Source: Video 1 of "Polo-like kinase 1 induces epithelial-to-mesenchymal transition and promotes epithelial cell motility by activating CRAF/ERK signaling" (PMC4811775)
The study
The authors use lentivirus to overexpress the kinase PLK1, a cell cycle regulator, in the immortalised normal human prostate epithelial line RWPE-1, and test what this does to cell behaviour, including motility.

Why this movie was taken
It is the control half of a pair of single-cell motility recordings; the partner movie shows PLK1-overexpressing cells. The cells here are control RWPE-1 cells (the paper's controls carry empty lentivirus), plated sparsely on a collagen-coated dish and kept at 37°C. Single greyscale panel that appears to be transmitted light; the exact contrast mode is not stated, and no fluorescent marker is shown. Images were taken every 3 min on a Zeiss Cell Observer microscope; the methods give 9 h of imaging, and the yellow clock in this file runs from 0 to about 8 h 36 min (173 frames). No scale bar is visible. Individual cells were tracked manually for track distance and velocity.

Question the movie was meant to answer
How do individual, sparsely plated control cells behave over several hours, and how far, how fast and along what paths do they move, if at all?

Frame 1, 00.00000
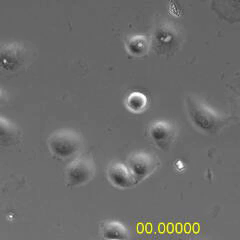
These are control prostate epithelial cells, non-tumorigenic RWPE-1 carrying normal levels of PLK1, plated so sparsely that most have free collagen around them. On collagen, epithelial cells generally grip through integrins, push out thin lamellipodia by Rac- and Arp2/3-driven actin assembly, and pull the rear in with myosin II, while cadherin junctions tend to hold touching neighbours together. The recording asks how much net travel that machinery produces without extra PLK1, giving the baseline for the overexpressing cells.

Most cells have already attached and spread to some degree, showing a thick, domed body around the nucleus and a thin, low-contrast skirt of cytoplasm. Several are roughly rounded in outline with no clear front or rear. The elongated cell on the right, drawn out into tapered ends, looks the most polarised, but one frame cannot show whether it is migrating. Two pairs are in contact, and in the lower central pair a straight, taut-looking edge spans the two cells, probably under actomyosin tension; these could be recent sisters or chance neighbours.

One isolated cell is spherical with a bright phase-like halo, so it stands tall and is barely spread. It could be in mitosis, loosely attached or dying; division, respreading or blebbing would tell these apart.

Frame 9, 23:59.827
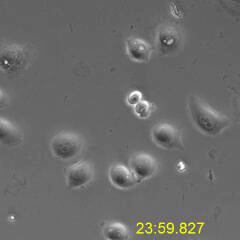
The rounded cell was in mitosis, not dying, and over these 24 minutes it divides. It stayed spherical for at least the first 15 minutes, was oblong with a slight waist by 21 minutes, and three minutes later is two daughters touching at a narrow neck. Such rapid pinching fits anaphase elongation followed by a RhoA-driven actomyosin ring; in other cells, endogenous PLK1 helps position that RhoA through Ect2 at the central spindle. The lower daughter has an irregular, lumpy rim, probably cortical blebbing; its larger size could reflect early spreading or tilt. Whether the neck has been cut cannot be seen.

The interphase cells mostly remodel in place. The lower central pair's taut edge has retracted while their contact holds, and the elongated cell has shortened its drawn-out end. The cell below the dividing one shifts slightly, broadens and extends a pointed tip in a new direction, so protrusion is active but net travel is small, part of it common drift.

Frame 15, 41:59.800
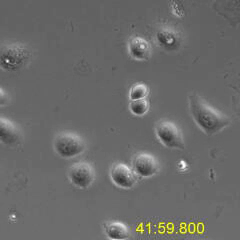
The two daughters are leaving mitosis and settling against each other as a pair. The lower daughter's lumpy rim smooths within three minutes, so its blebbing was brief and its larger size transient; the sisters end nearly equal. Both then enlarge in outline and lose much of their bright halo, as expected if mitotic cortical tension falls and they begin to flatten and re-adhere.

Their narrow contact widens from about 33 to 39 minutes into a broad, straight interface, probably as E-cadherin adhesion spreads across the softening cortices. Meanwhile the pair swings from oblique to nearly end-on, perhaps because the sisters grip the collagen unevenly. Abscission is not resolved; a midbody bridge may persist.

Among the interphase cells, the one below the daughters keeps its pointed tip and edges slightly toward it, beyond the common drift. Others withdraw corners and round up, and the lower central pair stays joined, so remodelling still yields little travel.

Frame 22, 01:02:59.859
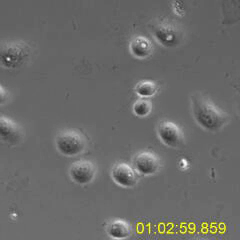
The two sisters are beginning to part. Their broad interface holds until about 48 minutes, then narrows over the next quarter hour while their centres move apart, leaving them barely touching or joined by something too thin to resolve. The earlier idea of spreading E-cadherin adhesion is therefore weakened: the flat contact may have been mostly two soft cortices pressed together.

The upper sister seems to drive this. It widens sideways into a lens shape from about 54 minutes, sends a thin tip away from its sister at 60 minutes, and the tip is much reduced three minutes later. Probably it is regaining integrin grip and testing the collagen with short-lived actin protrusions. The lower sister stays small and round, so the two re-spread unequally.

Among interphase cells, the one below the sisters loses its pointed tip and stops advancing. The smaller cell of the upper pair withdraws its corner and rounds up; this could be simple retraction or early mitotic rounding.

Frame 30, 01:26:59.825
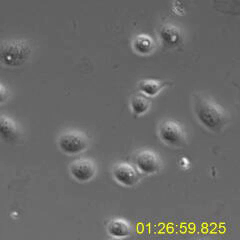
The sisters are re-spreading in opposite directions while staying together, so the parting suggested in my last note has stalled. Their centres end about as far apart as they began, and the narrow contact broadens again as both cells change shape. Renewed cortical contact, cadherin adhesion or a persisting midbody bridge could each hold them; these frames cannot separate them.

The upper sister now polarises. From about 72 to 75 minutes it draws out a thin tip away from its sister, and unlike the earlier one this tip lasts to 87 minutes, probably because integrin adhesions now anchor its actin. The lower sister elongates briefly, rounds out, then puts a small point on its own free side by 87 minutes.

Nearby, the single cell below them extends and withdraws a tip, while the larger cell of the upper pair pulls in its skirt. Its smaller neighbour stays round without dividing, so mitosis is unproven. Most cells still barely travel beyond drift.

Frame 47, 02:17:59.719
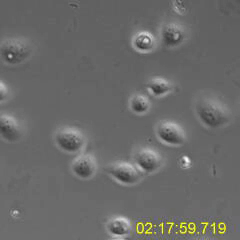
Neighbouring cells are probing one another with protrusions while their bodies stay nearly in place. In the lower central pair, the cell facing the left-hand pair grows a thin process toward the nearest cell there by about 1 h 45 min, keeping its contact with its partner. That neighbour elongates toward it, and by 1 h 54 min their tips nearly meet. Within six minutes the neighbour pulls back and rounds, while the process persists. This could be contact inhibition of locomotion, but touching is unresolved, and ordinary retraction would look the same. By 2 h 09 min the neighbour is linked to its upper companion by a thin cytoplasmic edge.

The sisters part further, mostly because the upper one shifts away. Its tip was withdrawn by 1 h 45 min and later regrown, so my stable-anchorage reading was too strong. The lower sister spreads a flat edge on its free side, then retracts it and rounds.

The round cell of the upper pair still has not divided after 75 minutes, making normal mitosis less likely.

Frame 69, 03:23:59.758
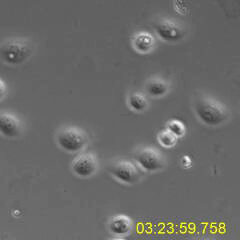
A second control cell enters mitosis and divides: the single cell below the sisters, which had been extending and withdrawing tips. It is still oval at 2 h 30 min, pulls in its margins by 2 h 39 min, and is a tall, bright-rimmed sphere by 2 h 51 min, as expected when adhesions loosen and myosin stiffens the cortex. Its dark nucleolus-like spots are no longer distinct by then, consistent with nuclear breakdown. It stays round through 3 h 18 min, probably while the spindle aligns chromosomes. At 3 h 21 min it is elongated and waisted, with separated dark masses that are probably the parting chromosomes, and by 3 h 24 min it is two similar daughters. They separate roughly across the cell's former long axis, so that shape did not simply set the division axis, though spindle or cell rotation could explain this.

The upper pair's round cell has stayed undivided far longer, making normal mitosis still less likely.

Elsewhere, the older sisters stay close as the upper one loses its pointed ends, the lower central process shortens, and the large right-hand cell transiently sharpens one end. Travel remains small.

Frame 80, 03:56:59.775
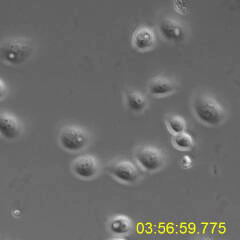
The newest sisters leave mitosis along nearly the same course as the first pair, so that sequence looks like ordinary behaviour for these control cells. They stay bright and rounded through 3 h 36 min, then dim and flatten by 3 h 42 min, probably as mitotic cortical tension falls and integrin grip returns. Their contact broadens at that point and narrows again by 3 h 51 min, similar timing after division to the first pair. Meanwhile the lower sister swings from one side of its partner to the other, turning the pair by roughly 60–70 degrees. Unequal traction on collagen could do this, with cortical adhesion or a midbody bridge holding them together.

The older sisters now re-spread more convincingly. The lower one loses its halo and puts out pointed margins, the upper becomes lens-shaped with a tip on its free side, and their bodies move slightly apart.

The upper pair's round cell remains undivided as its neighbour draws away. Most other cells remodel with little net travel.

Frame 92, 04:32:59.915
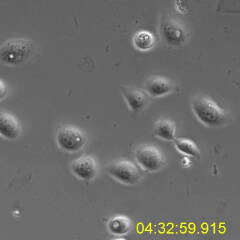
The newest sisters re-spread and pull apart, each crawling outward while a narrow link holds them together. Both lengthen along their shared axis by 4 h 03 min and taper toward each other by 4 h 09 min. The upper sister then broadens and grows angular margins, while the lower draws into a spindle with a pointed free end. Their centres end roughly 40–50% farther apart, with almost no common drift, so this is real movement. Renewed integrin grip and opposing actin-driven traction probably power it. The thin strand between their tips, about 70 minutes after division, could be an uncut midbody bridge, a stretched adhesion or a retraction fibre. This pair separates more evenly than the first.

The older sisters come back together, the lower one extending a pointed corner on its free side, though sharper focus at the end exaggerates its edges. The upper pair's round cell still has not divided, and most other cells stay in place.

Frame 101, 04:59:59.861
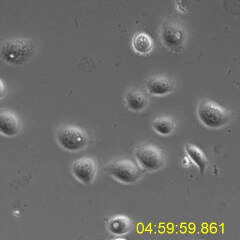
The newest sisters complete their visible separation: opposing traction draws the link between them longer and thinner until it disappears between 4 h 54 min and 4 h 57 min, just over 90 minutes after division. The upper sister fans out and sends a thin tip away from its sister by 4 h 54 min, while the lower sister stays spindle-shaped with a pointed free end. Loss of the link fits midbody abscission, but a stretched adhesion or retraction fibre giving way would look the same. Pulling need not be what cuts a bridge: in HeLa cells tension on it delays abscission (PMC9730121).

Once released, the upper sister loses its tips and rounds up near its earlier position. The lower stays polarised, with a blunt rear, and accounts for most of the roughly 60% gain in separation. Stored tension probably helped both tails snap back.

The older lower sister also loses its angular corner by 5 h. The upper pair's round cell remains undivided, and most other cells barely travel.

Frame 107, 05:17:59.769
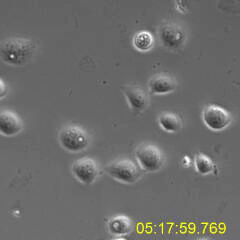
The newest sisters keep moving apart without a visible link, mostly through the lower one. It pulls its blunt rear forward while its pointed front shortens to a stub by 5 h 09 min, then becomes compact and lemon-shaped, shifting away from the stationary particle beside it. Myosin contraction against a better-anchored front probably moves the body, but losing the front means losing polarity, so this looks like a short step and not sustained migration. The upper sister flattens into an oval and edges sideways, leaving the pair roughly 15% farther apart.

The large right-hand cell withdraws its tapered end and becomes rounder, taller and brighter-rimmed by 5 h 18 min. Cortical tension may be rising as it enters mitosis, but dark internal spots remain and other cells have retracted like this without dividing.

The older lower sister spreads again, with angular corners on its free side by 5 h 15 min, so its earlier retraction was temporary. The upper pair's round cell remains undivided.

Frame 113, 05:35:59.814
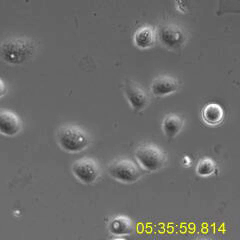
The large right-hand cell completes rounding and has probably entered mitosis, which would be the third entry here. It still has a blunt point at 5 h 21 min, is a smooth sphere with a bright rim three minutes later, and stays spherical through 5 h 36 min. Its dark internal spots are no longer distinct, consistent with nuclear breakdown, though its height may blur them. Adhesion loss and rising cortical myosin tension would produce this shape; division has yet to confirm it.

The upper pair's long-rounded cell does the reverse. From about 5 h 24 min its halo weakens, and it broadens toward its neighbour with a flattened facing edge by 5 h 33 min. It is therefore alive and regaining grip without having divided, which favours weak attachment over mitosis, although mitotic slippage remains possible.

The newest upper sister grows a point from about 5 h 33 min, aimed between its sister and the lower central pair and so not clearly at either. Its sister rounds up against a dark particle on the collagen, and their separation stalls. The lower central cell withdraws its probing process while keeping its partner contact.

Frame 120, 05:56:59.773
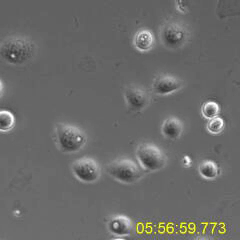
The large right-hand cell divides, confirming the third mitosis suspected earlier. It stays spherical through 5 h 51 min, has a deep waist at 5 h 54 min, and is two similar daughters joined at a narrow neck three minutes later. About 30 minutes from full rounding to furrowing matches the second division, so these control cells probably satisfy the spindle checkpoint and fire the contractile ring on a normal schedule. Abscission is unresolved.

A cell at the left margin withdraws its skirt and becomes a tall, bright-rimmed sphere by about 5 h 51 min, probably a fourth mitotic entry, though simple retraction remains possible.

The upper pair's long-rounded cell loses its flattened edge and is round again by 5 h 48 min, so the regained grip I described was brief.

The newest upper sister withdraws its point, while the upper cell of the left-hand pair extends an angular corner on its free side. Protrusion still yields little travel.

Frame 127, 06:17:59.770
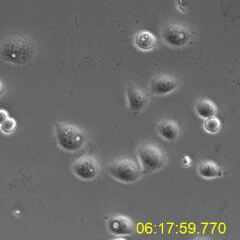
The left-margin cell divides, confirming the fourth mitosis suspected earlier. It remains a bright sphere through 6 h 12 min, is slightly oval three minutes later, and is two touching daughters by 6 h 18 min. About 27 minutes from full rounding to division matches the earlier cells, so spindle assembly and cytokinesis look consistently timed in these controls.

The right-hand sisters leave mitosis unequally. The upper one starts a tip on its free side within minutes of division and is drawn out by 6 h 06 min, far sooner than the first pair's comparable tip. It then dims and broadens into an oval, probably because its cortex softens and integrin grip returns early. The lower stays tall and bright-rimmed, still touching its sister, so re-adhesion is not locked to time since division.

The second division's lower sister flattens and draws out toward the dark particle at its margin. That particle has left its resting place and shifts with the cell edge, so it is probably stuck to the cell and under traction.

The upper pair's long-rounded cell again pushes a small blunt point toward its neighbour from about 6 h 12 min. The upper cell of the left-hand pair draws its corner into a longer point, then partly withdraws it. Net travel remains small.

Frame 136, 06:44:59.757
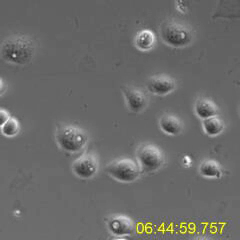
The late-dividing sisters leave mitosis at different rates, each pair re-adhering while pressed together. The right-hand lower sister, which lagged, enlarges from 6 h 24 min and loses its bright rim by about 6 h 36 min, some 40 minutes after division. The left-margin sister in view also enlarges, but it has dimmed only part-way by 6 h 33 min and is still bright-rimmed at 6 h 45 min. Both contacts broaden, repeating the earlier pairs' sequence; softened cortices pressing together could explain this without mature cadherin junctions.

The upper sister of the second division takes a short migratory step. It widens on one side and tapers opposite by 6 h 30 min, then withdraws the taper and shifts away from it by roughly a quarter of a cell diameter. Forward traction followed by myosin-driven tail release fits, but it then becomes oval and loses polarity.

In the left-hand pair, a thin edge again joins the two cells as the upper loses its long point. The lower central cell regrows a point toward them, while the upper pair's round cell loses its blunt point. Most cells still stay in place.

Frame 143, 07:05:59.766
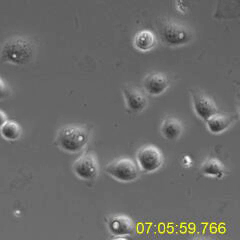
The right-hand sisters now re-spread and pull in opposite directions, about an hour after dividing. The upper one puts out a tip on its free side by 6 h 51 min and lengthens into a teardrop. The lower, which regained grip later, stays compact until about 7 h, then draws out toward the right margin within three minutes. Their broad interface shrinks to a narrow junction, so it was easily reversed, probably by opposing integrin-anchored traction; whether a midbody bridge persists is unresolved. This resembles the second pair's parting.

In the lower central pair, the right-hand cell withdraws its skirt and corner between 7 h and 7 h 06 min, becoming a taller, bright-rimmed sphere beside its partner. This could be a fifth mitotic entry, but other cells have rounded without dividing.

The second division's upper sister briefly extends and retracts a point, while the first division's upper sister shortens and shifts toward its sister. The upper pair's round cell remains undivided.

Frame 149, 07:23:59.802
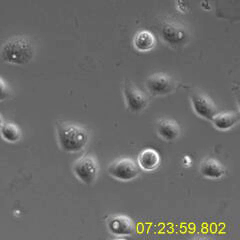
The right-hand cell of the lower central pair finishes rounding, so the fifth mitotic entry suspected earlier is now likely. It keeps a blunt lower point until about 7 h 12 min, is nearly smooth by 7 h 15 min, and then becomes a more compact, bright-rimmed sphere. Adhesion disassembly and rising cortical myosin tension would do this, and its partner stays beside it. Division has yet to confirm it.

The right-hand sisters keep stretching apart: the lower one moves toward the right margin while the upper stays nearly still, leaving a narrow link that may be a midbody bridge or an adhesion. One-sided traction probably drives this.

The first division's upper sister lengthens away from its sister and draws out a tip by about 7 h 15 min, then flattens. A thin dark strand beyond it at the end could be a process or drifting debris.

The left-margin sister only now loses its bright rim, about an hour after dividing. Its interface with its sister gives way from about 7 h 09 min as that sister leaves the field, so this pair parts too. The upper cell of the left-hand pair regrows an angular corner. The upper pair's round cell remains undivided.

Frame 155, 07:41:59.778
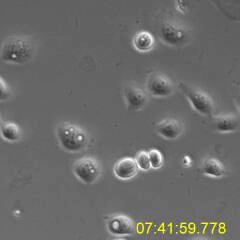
The right-hand cell of the lower central pair divides, confirming the fifth mitosis. It stays spherical through 7 h 33 min, elongates at 7 h 36 min, is deeply furrowed three minutes later, and is two similar daughters pressed together by 7 h 42 min. About 24 minutes from full rounding to furrowing again fits normal spindle assembly and checkpoint release. The daughters line up with their older partner; in MDCK epithelial cells E-cadherin contacts recruit LGN and orient spindles (PMC5216124), but one case could be chance. That partner loses its tapered end from about 7 h 33 min and becomes a bright-rimmed near-sphere, possibly a sixth mitotic entry.

The right-hand sisters part further, now mostly because the upper one moves away behind a lengthening tip, but a thin, faint strand still runs between them. That tip occupies the path of the strand noted last time, so a cell process now seems likelier than debris. The first division's upper sister rounds up opposite it, perhaps a contact response. The left-hand pair loses its corners and joining edge.

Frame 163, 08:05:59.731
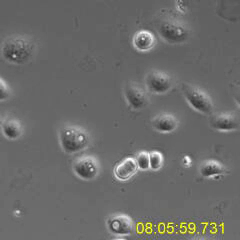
The older partner in the lower central group has now entered anaphase, confirming the suspected sixth mitosis. Still oval at 7 h 42 min, it is spherical three minutes later and stays so through 8 h 03 min, then elongates with a shallow waist by 8 h 06 min. About 20 minutes of full rounding roughly matches the earlier cells. Its division axis points obliquely toward the touching daughters, so cadherin-guided spindle orientation gains slight support, though its oval shape just before rounding had a similar tilt and could explain it.

Those daughters press into a broad, straight interface but remain tall and bright-rimmed about 27 minutes after furrowing, so cortical tension and weak spreading probably persist.

The second division's upper sister holds a pointed front until about 7 h 51 min, shifts that way by roughly a quarter of its diameter, then becomes oval: another short step that ends with lost polarity. The right-hand upper sister shortens its long tip, yet a thin strand still joins it to its sister more than two hours after they divided, longer than the second division's link lasted. It could be an uncut bridge, an adhesion or a retraction fibre. The upper pair's round cell remains undivided.

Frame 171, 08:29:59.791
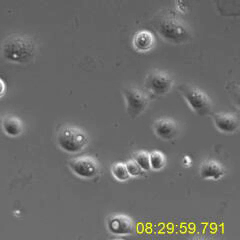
The sixth mitosis is confirmed: the older partner in the lower central group divides within three minutes of its shallow waist, so its contractile ring, probably RhoA-driven, closes on the same rapid schedule as before. Its daughters join the previous two in a bent chain of four. By 8 h 27 min they dim and press together along a broader interface, probably as mitotic cortical tension falls. The inner daughter looks smaller, perhaps because it is squeezed between neighbours. The preceding sisters remain tall and bright-rimmed about 50 minutes after furrowing, so crowding may be slowing their re-spreading.

In the central cluster, the cell nearest this chain withdraws a side tip, points toward the chain by 8 h 18 min, shifts that way by about a fifth of its diameter, then becomes oval: another short step that loses polarity. Its left-hand neighbour spreads into a triangle and reaches the cell above through a thin edge.

A cell cut by the left margin becomes bright-rimmed from 8 h 27 min, possibly mitotic or simply retracting. The upper pair's round cell remains undivided.

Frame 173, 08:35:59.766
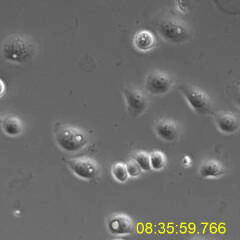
The newest sisters re-spread unequally, about 27 minutes after their ring closed. The inner daughter dims further and enlarges between its two neighbours, probably as its cortex softens and it flattens, while its outer sister stays bright-rimmed and lengthens along their shared interface. The most enclosed cell is thus flattening first, which weakens my suggestion that crowding slows re-spreading. The preceding sisters are still tall nearly an hour after furrowing, so recovery of grip varies from cell to cell.

In the left-hand pair, the lower cell extends a point away from the chain and the upper cell broadens on the same side, yet their bodies barely shift. The triangular cell's thin link to the cell above fades, so that contact was brief or is now too faint to see.

The left-margin cell remains bright-rimmed without visible division, and the upper pair's round cell ends the recording undivided. Overall, these controls divide readily and protrude often, but mostly take short, unsustained steps.

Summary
These control prostate epithelial cells grip collagen, extend and withdraw protrusions, and periodically give up that grip to divide. Most interphase cells remodel almost in place, probably through actin-driven protrusion countered by myosin contraction. Six cells divide: one already rounded at the start, which divides by 24 min, then others at about 3 h 24 min, 5 h 54 min, 6 h 18 min, 7 h 39 min and 8 h 06 min. Where entry was visible, cells stayed fully round for roughly 20–30 min, then furrowed within minutes. Daughters typically dimmed and flattened later, consistent with falling mitotic tension and returning integrin adhesion, although timing varied. The second division's sisters pulled apart from about 4 h, their link vanishing by 4 h 57 min. The right-hand sisters drew apart from around 7 h but stayed joined by a thin strand to the end, over 2.5 h after dividing, while the first pair stayed close. The last two divisions left a chain of four by 8 h 09 min. One cell lost its corners by about 1 h and then stayed rounded without dividing, apart from a brief respreading near 5 h 30 min.

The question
The movie answers this partly. Control cells are protrusive but weakly motile: they sharpen, shift by perhaps a quarter of a diameter, then lose polarity. Between 0 and 8 h 36 min, the left-hand and upper pairs move little more than the stationary particles, whose shared shift by 2 h 18 min reveals drift. The clearest traveller is the second division's lower daughter, which ends roughly two cell diameters from its mother's starting place; frames at 2 h 18 min and 5 h 18 min bracket most of this. It then barely advances for three hours. Without a scale bar or tracks, I cannot give absolute distance or speed, and this movie alone cannot show PLK1's effect.

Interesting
1. The largest displacement follows division. Sister separation could disperse cells more than interphase migration does, so changed division rates might influence motility tracks. I am fairly sure of the pattern, but it rests mainly on one pair. Tracking many cells by time since division, with and without cell-cycle arrest, would test it.

2. The two touching lower central cells divide about 27 min apart and form a chain. They might be cycle-synchronised sisters, with cadherin contacts guiding their spindles, as E-cadherin does in MDCK cells (PMC5216124); chance or prior shape remains plausible. Confidence is low. Lineage tracing, a FUCCI cell-cycle reporter, spindle imaging and E-cadherin depletion would help.

3. Bright, rounded inclusions enlarge in several cells. The upper pair carries them from the start and the bottom cell from early on, while in the left-hand pair's upper cell one is clear by about 4 h, with others joining it by 7 h 06 min. Sharper focus from 4 h 33 min exaggerates this, but enlargement continues afterwards. They could be vacuoles, macropinosomes, lipid droplets or engulfed debris; their identity is not clear. Dextran uptake, LysoTracker and lipid dyes would distinguish them, and unilluminated controls would test imaging stress.

